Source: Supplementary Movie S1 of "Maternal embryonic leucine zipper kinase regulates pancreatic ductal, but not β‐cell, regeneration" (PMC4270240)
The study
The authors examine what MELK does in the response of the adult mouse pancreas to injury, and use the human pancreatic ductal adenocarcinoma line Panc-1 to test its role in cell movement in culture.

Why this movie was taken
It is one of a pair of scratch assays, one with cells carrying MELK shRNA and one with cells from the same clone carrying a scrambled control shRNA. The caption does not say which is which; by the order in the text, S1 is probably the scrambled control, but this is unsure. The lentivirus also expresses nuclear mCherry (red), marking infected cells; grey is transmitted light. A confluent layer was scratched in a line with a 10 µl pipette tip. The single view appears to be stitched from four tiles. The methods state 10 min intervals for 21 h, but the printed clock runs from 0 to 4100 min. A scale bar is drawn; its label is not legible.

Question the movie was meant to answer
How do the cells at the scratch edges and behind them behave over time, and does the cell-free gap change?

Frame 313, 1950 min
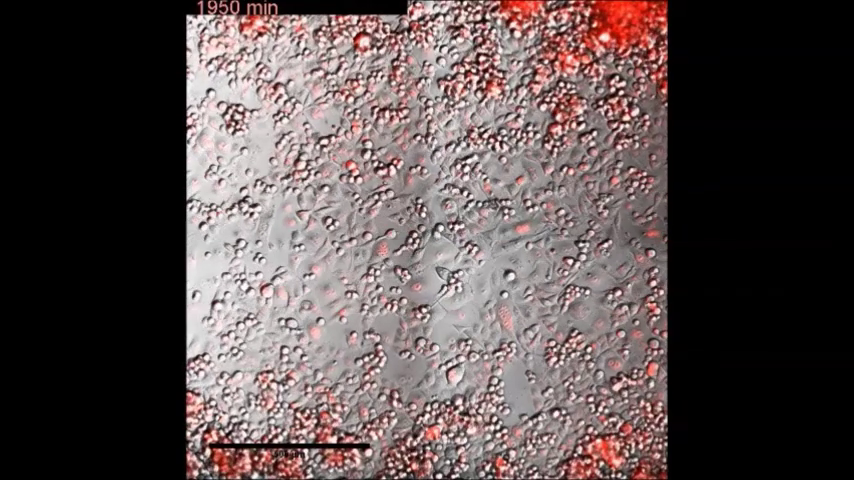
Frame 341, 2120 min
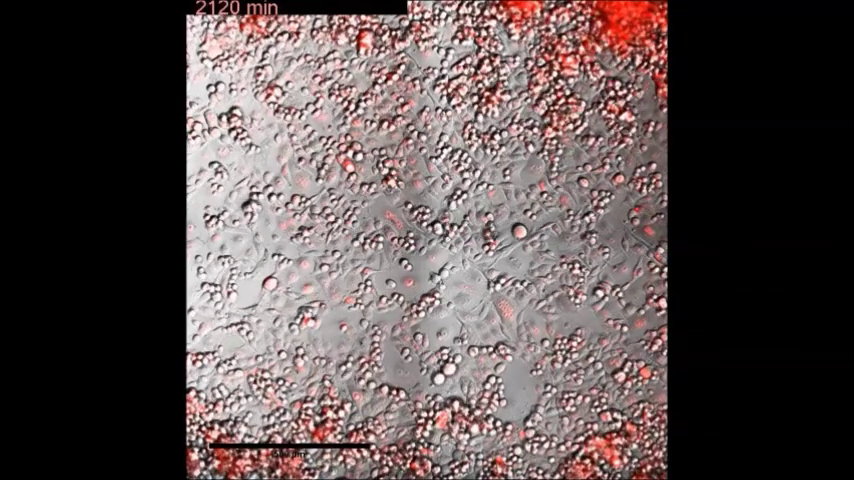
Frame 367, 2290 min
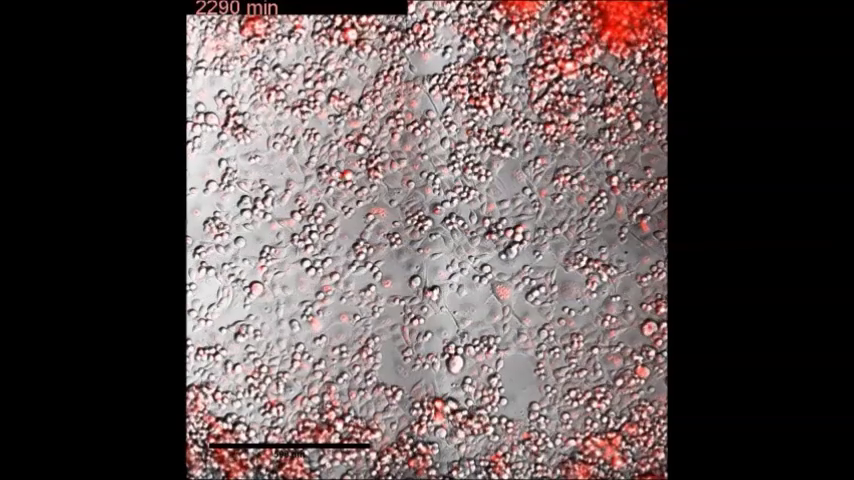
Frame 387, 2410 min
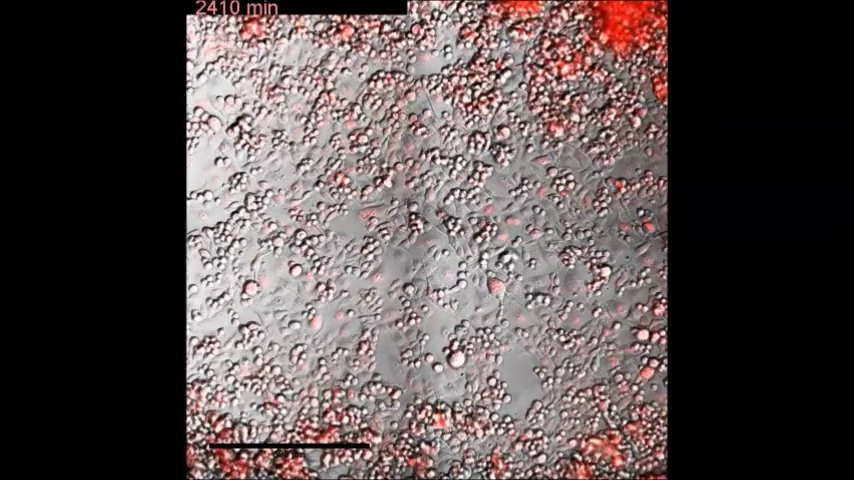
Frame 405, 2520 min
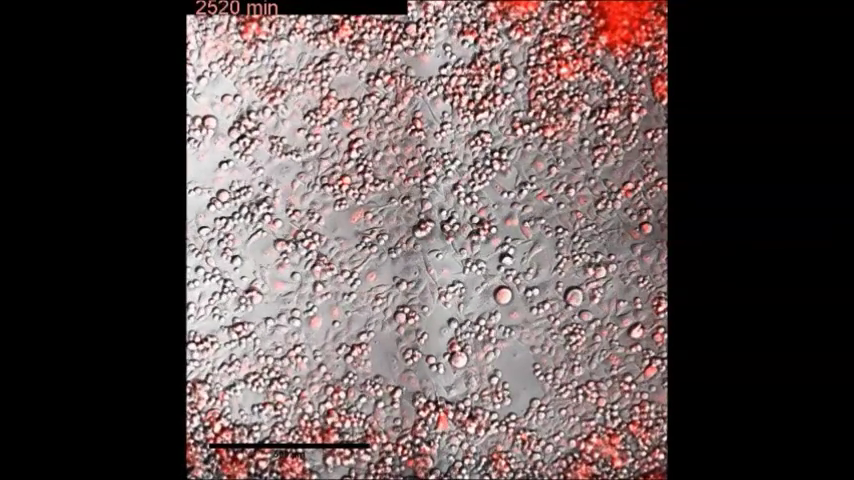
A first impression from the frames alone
Possible cleavage followed by re-fusion, then hours as a sphere and respreading as one cell. Seen: a thick cell becomes a sphere by about 1960 min, turns lobed near 2060-2080 min, and is two large touching bodies at about 2100-2120 min. It is one larger smooth body by about 2190 min. It stays round until about 2540 min and flattens with one diffuse mCherry area by 2620 min. Established: a regressed cleavage furrow produces a binucleate or tetraploid cell. Inference: this may be an origin event for the large cells in this culture. Unexplained is the roughly 350 min spent round after the apparent regression, when cells usually respread promptly. Overlying small cells make identity uncertain.

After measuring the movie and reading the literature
Giant cancer cell cleaves, re-merges, then flattens again
A giant Panc-1 cell rounded up, pinched into lobes and then two bodies, became one ball again within about two hours and flattened hours later as one cell; 8 of the 11 giant round cells seen to lobe in the two movies (4 in each) also returned to one body.

What cannot be tested comes first. There is no chromosome, spindle or membrane marker, so mitosis, an open link between the bodies, and ploidy are inferred. The red-signal test was run and is inconclusive: the grey image is almost saturated inside the bright spheres and caps the red.

The observation itself holds. A very large flat Panc-1 cell with clustered red signal is visible from f261. It is a sphere at f315-329, breaks into at least three lobes at f331-335, and is two large touching bodies at f337-349 and one body at f351. It stays round to f405, about 340 clock minutes, then flattens as one cell; a giant flat cell remains hours later. Radii before and after are similar, about 7.6 and 7.1-7.4 px. The two bodies together hold about a quarter less volume or more, which a hidden third lobe might explain but which was not shown. Continuity is better evidence that these were not two strangers: both bodies come from one sphere and none leaves.

I followed the other giant spheres found by an automated search. Of 11 that lobed, 8 became one body again: 4 of 5 in the main movie and 4 of 6 in S2. Three did not fit: one clefts without separating, one is mixed, with a large body staying apart, and one ends in a mass of bodies. The search is not exhaustive, so this is a count, not a rate. Since both arms show it, it is not tied to MELK knockdown, though an effect on rate is untested.

For cell A the best reading, about 75%, is an abortive, possibly multipolar, cytokinesis with furrow regression. The main rival is violent contraction around a long mitotic arrest, which I cannot exclude for the other cells. The first reader's 'origin event' is not supported: this cell was already giant long before it rounded.

The long round phase afterwards is real but variable, from about 50 to over 300 minutes, so it is no signature; its cause is unknown.

The source paper's passages and Figure 6 concern migration and do not mention it. The nearest paper opened filmed constriction that reverses and leaves multinucleated cells in sarcoma lines. Related events are known in heated cancer cells, giant ovarian cancer cells and MELK-depleted breast cancer cells. What is left is a new example, in giant Panc-1 cells, of a known kind.

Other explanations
1. Lobing is violent cortical contraction or blebbing, at exit from a long mitotic arrest (slippage) or before a second round phase that is the real mitosis. About 17% for A; cannot be excluded for the other 7 cells. For: irregular lobes, long round phases before lobing in some (about 800 min in (565,300), about 1,500 min in S2 (499,423)). Against in A: two smooth bodies for about 75 min. The red overlay cannot date envelope breakdown.
2. Complete separation, then true fusion of daughters. About 5%; not separable from regression here.
3. Two overlapping cells, one leaving. About 3%. Against: common origin from one sphere, no departing body. For: the merge falls between two kept frames and the two-body volume is short.
4. Frame, tile or display artefact. Below 2% for the shape change; real for the apparent red dilution.
5. MELK shRNA as the cause: not supported, since both arms show it (4 of 5 and 4 of 6), but rates were not measured and arm labels are unsure, so an effect on rate is untested.
6. Death and fragmentation: A respreads and a giant flat speckled cell remains. S2 (559,354) could have fragmented.

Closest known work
Nearest opened: PMC2669054. Time-lapse in myxofibrosarcoma lines; cells round, furrow, and constriction stops and reverses, leaving multinucleated cells (83 and 16 events). Same: spontaneous furrow reversal in tumour cells. Left as new: Panc-1, a giant cell as the starting point, and 8 of 11 lobing giants returning to one body; the passages I read do not mention a long round phase afterwards.
PMC6721694 (opened): heat-stressed MGC-803 and MCF-7; polyploid cells from slippage, cytokinesis failure or fusion divide multipolarly. Differs: stress, lines.
PMC9957731 (opened): giant ovarian cancer cells with multipolar and restitution endomitosis and micronuclei without cytokinesis. Differs: line, markers.
PMC4059381 (opened): MELK depletion in basal-like breast cancer cells gives failed cytokinesis and two nuclei. Differs: here in both arms.
PMC4891019 (abstract only): cytokinesis regression then multipolar mitosis after chrysotile. PMC11269155 (abstract only): review listing cytokinesis failure and slippage.
All four opened papers were read by keyword passages only.

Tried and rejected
Dating envelope breakdown from mCherry: rejected, red saturates inside bright spheres. Counting nuclear foci: only 1-3 peaks found, before and after, so 'speckled' is a visual statement that the peak count does not confirm. Frequency or between-arm comparison: not given, as the sphere search also catches clumps, misses cells and mixes tracks. Matched control of ordinary divisions: not run; one small cell only. Full frame rate: not available, so the merge is timed to about 12-20 min.

